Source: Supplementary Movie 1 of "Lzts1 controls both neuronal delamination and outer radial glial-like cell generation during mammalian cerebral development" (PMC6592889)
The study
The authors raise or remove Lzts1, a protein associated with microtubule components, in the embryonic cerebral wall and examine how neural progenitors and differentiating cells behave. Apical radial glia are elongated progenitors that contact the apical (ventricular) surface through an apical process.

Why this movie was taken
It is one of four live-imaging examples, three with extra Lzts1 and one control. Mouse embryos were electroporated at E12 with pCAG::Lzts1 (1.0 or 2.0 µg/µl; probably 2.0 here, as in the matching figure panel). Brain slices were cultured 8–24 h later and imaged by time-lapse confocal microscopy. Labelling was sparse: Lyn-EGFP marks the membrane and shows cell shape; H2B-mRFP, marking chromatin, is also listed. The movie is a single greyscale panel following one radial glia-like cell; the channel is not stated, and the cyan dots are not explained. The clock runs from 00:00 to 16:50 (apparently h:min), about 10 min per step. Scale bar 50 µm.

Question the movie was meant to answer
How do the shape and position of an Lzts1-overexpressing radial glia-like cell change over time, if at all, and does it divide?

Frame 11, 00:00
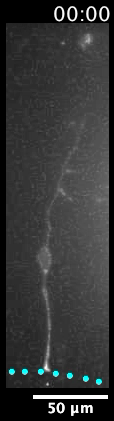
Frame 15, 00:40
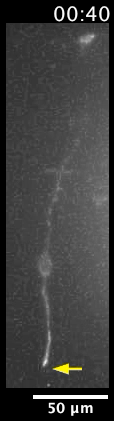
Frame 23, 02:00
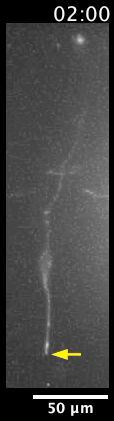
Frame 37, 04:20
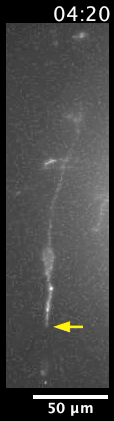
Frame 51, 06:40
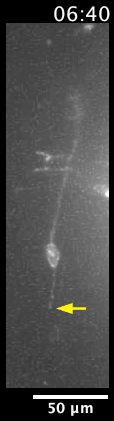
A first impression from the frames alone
The membrane mass decouples from the retracting tip, gathers at a stationary second swelling, then crosses the soma. Seen: at 00:20 the swelling sits at the apical tip. By 03:00 it lies roughly 10 µm basal to the tip, trailing a thin tail. At 03:30 there are two swellings. The one nearer the soma holds almost still until about 05:10 while the farther one closes on it. Bright membrane then moves to the apical pole of the soma (about 06:10) and past it to the basal root. From about 04:20 to 05:40 the tip hardly moves while membrane keeps shifting basally, so the mass is not simply the pushed-up end of a shrinking process. Inference: a transported organelle or membrane cluster (recycling endosomes, Golgi, perhaps the centrosome) pauses, collects material and then switches poles. Passive bunching of membrane in a contracting tube is the main alternative. Known: in delaminating chick neurons the centrosome is retained in the withdrawing process (PMC5653239), but apical-to-basal passage of a large membrane mass past the nucleus is not explained by the background.

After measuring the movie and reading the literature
Bright membrane mass leaves retracting tip, passes nucleus
In one filmed embryonic brain cell that withdraws its process from the ventricle, a bright clump of membrane leaves the withdrawing end, meets a second, stationary clump, crosses the cell body and settles on its opposite side, after which the cell body moves that way.

A radial glia-like cell that leaves the ventricle must withdraw its apical process and rebuild its polarity. The paper shows this cell as its example of simple retraction. The first reader saw something inside the retraction: bright membrane that leaves the tip, gathers at a second swelling and crosses the cell body.

What cannot be tested comes first. There is one such cell, no organelle marker and no drug. The full sequence is seen in 1 of 4 movies.

In that cell the observation holds. A kymograph shows a bright track from the apical tip through the soma to the root of the basal process. The mass is 2 µm from the arrowed tip at frame 14, 12 at frame 29 and 41 at frame 56. In frames 38-44 it moves at 13.4 µm/h, the tip at 2.7. A second swelling stays still while the farther one approaches at 9 µm/h, and they are one by about frame 41-43. The spot crosses the soma in frames 47-52 and remains basal. The soma moves basally afterwards.

Several measurements cut the other way. The mover itself does not pause. Mass and tip move at equal speed in frames 30-38. Signal is not conserved at the merger. The tip cap may not be the same object as the swelling of frame 28, because a weaker peak already sat there. In movie 2, the mass also lies apart from the tip, but it then follows the tip at 10-15 µm and stays apical to the nucleus until mitosis. The attached control keeps its mass at the endfoot.

I still favour relocating endomembrane, at about 65%, because bunching at a shrinking end does not predict a spot that outruns the tip and crosses to the other pole. That identity is inferred. Lyn does reside on Golgi and Rab11 membranes. Passive carriage as far as the soma remains a serious rival.

The source paper shows the frames in Fig. 6a but marks only the endfoot and describes only retraction; Supplementary Figs 7 and 16 add nothing on it. The core event is known: in delaminating mouse basal progenitors, marked Golgi moves past the nucleus into the basal process soon after detachment (PMC4754753). In zebrafish retinal ganglion cells the centrosome instead stays at the retracting tip.

What is left as new is narrow: one Lzts1-overexpressing cell in which a mobile and a stationary swelling meet before the crossing. I judge it a new case of known organelle relocation, not a new phenomenon. Golgi, Rab11 and centrosome markers at 1-2 min intervals, in several Type A cells, would decide it.

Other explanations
1. Passive bunching or a contraction bulge carried by the retracting process as far as the soma, with a separate basal focus appearing later: about 25%. For: equal speeds in f30-38; movie 2's constant gap; process signal falls as soma signal rises; the paper links Lzts1 to actomyosin. Against: the mass runs at 13.4-16.7 µm/h while the tip does 2.7-7.3, and the brightest spot can be followed within the soma frame by frame, f47-52.
2. Independent swellings forming and fading in place: about 5%. For: the weak separate peak at f20-25. Against: near-continuous track over hours.
3. Another cell's process or debris crossing: under 3%. The track stays on the cell axis on both sides of the soma; out-of-focus objects form separate tracks.
4. Focus, drift or display artefact: under 3%. Background rises smoothly, no saturation, ventricular speck stable; visible in Fig. 6a.
5. Centrosome alone: not separable here; it could travel with the membrane.

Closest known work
PMC4754753 (opened), nearest. Same: delaminating mouse cortical cell, live imaging, material passing the nucleus into the basal process just after delamination. Differs: identified Golgi (GalNAcT2-Cherry), normal basal progenitors. Left as new: an unmarked Lyn-EGFP mass in one Lzts1-overexpressing cell, and the meeting of a mobile and a stationary swelling.
PMC7252506 (opened): chick; a retained Arl13b particle stays at the withdrawing tip and ends near the soma. Differs: here the mass leaves the tip.
PMC5653239 (opened): chick; centrosome retained in the withdrawing process; no passage past the nucleus in the passages read.
PMC1636330 (opened): zebrafish retinal ganglion cells; centrosome stays at the retracting tip in 20 of 20 cells. Opposite behaviour.
PMC5428707 (opened): Lyn on Golgi/Rab11 endomembranes in MDCK cells; explains how the label could show organelles.
PMC7892903 (opened in part): review; no such passage found.

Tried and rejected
Automatic tip detection from the kymograph jumped to out-of-focus debris; its tip values were discarded for the authors' arrows and a second tail threshold. Soma segmentation failed from about f49 because bright background merged with it; pole brightness and kymograph edges were used. Signal conservation at the merger was tested and not found. Unbroken identity of the tip cap with the later swelling was tested and left ambiguous. Movie 2 as a replicate was tested: separation from the tip repeats, outrunning the tip and pole switch do not. Further literature searches gave nothing closer.

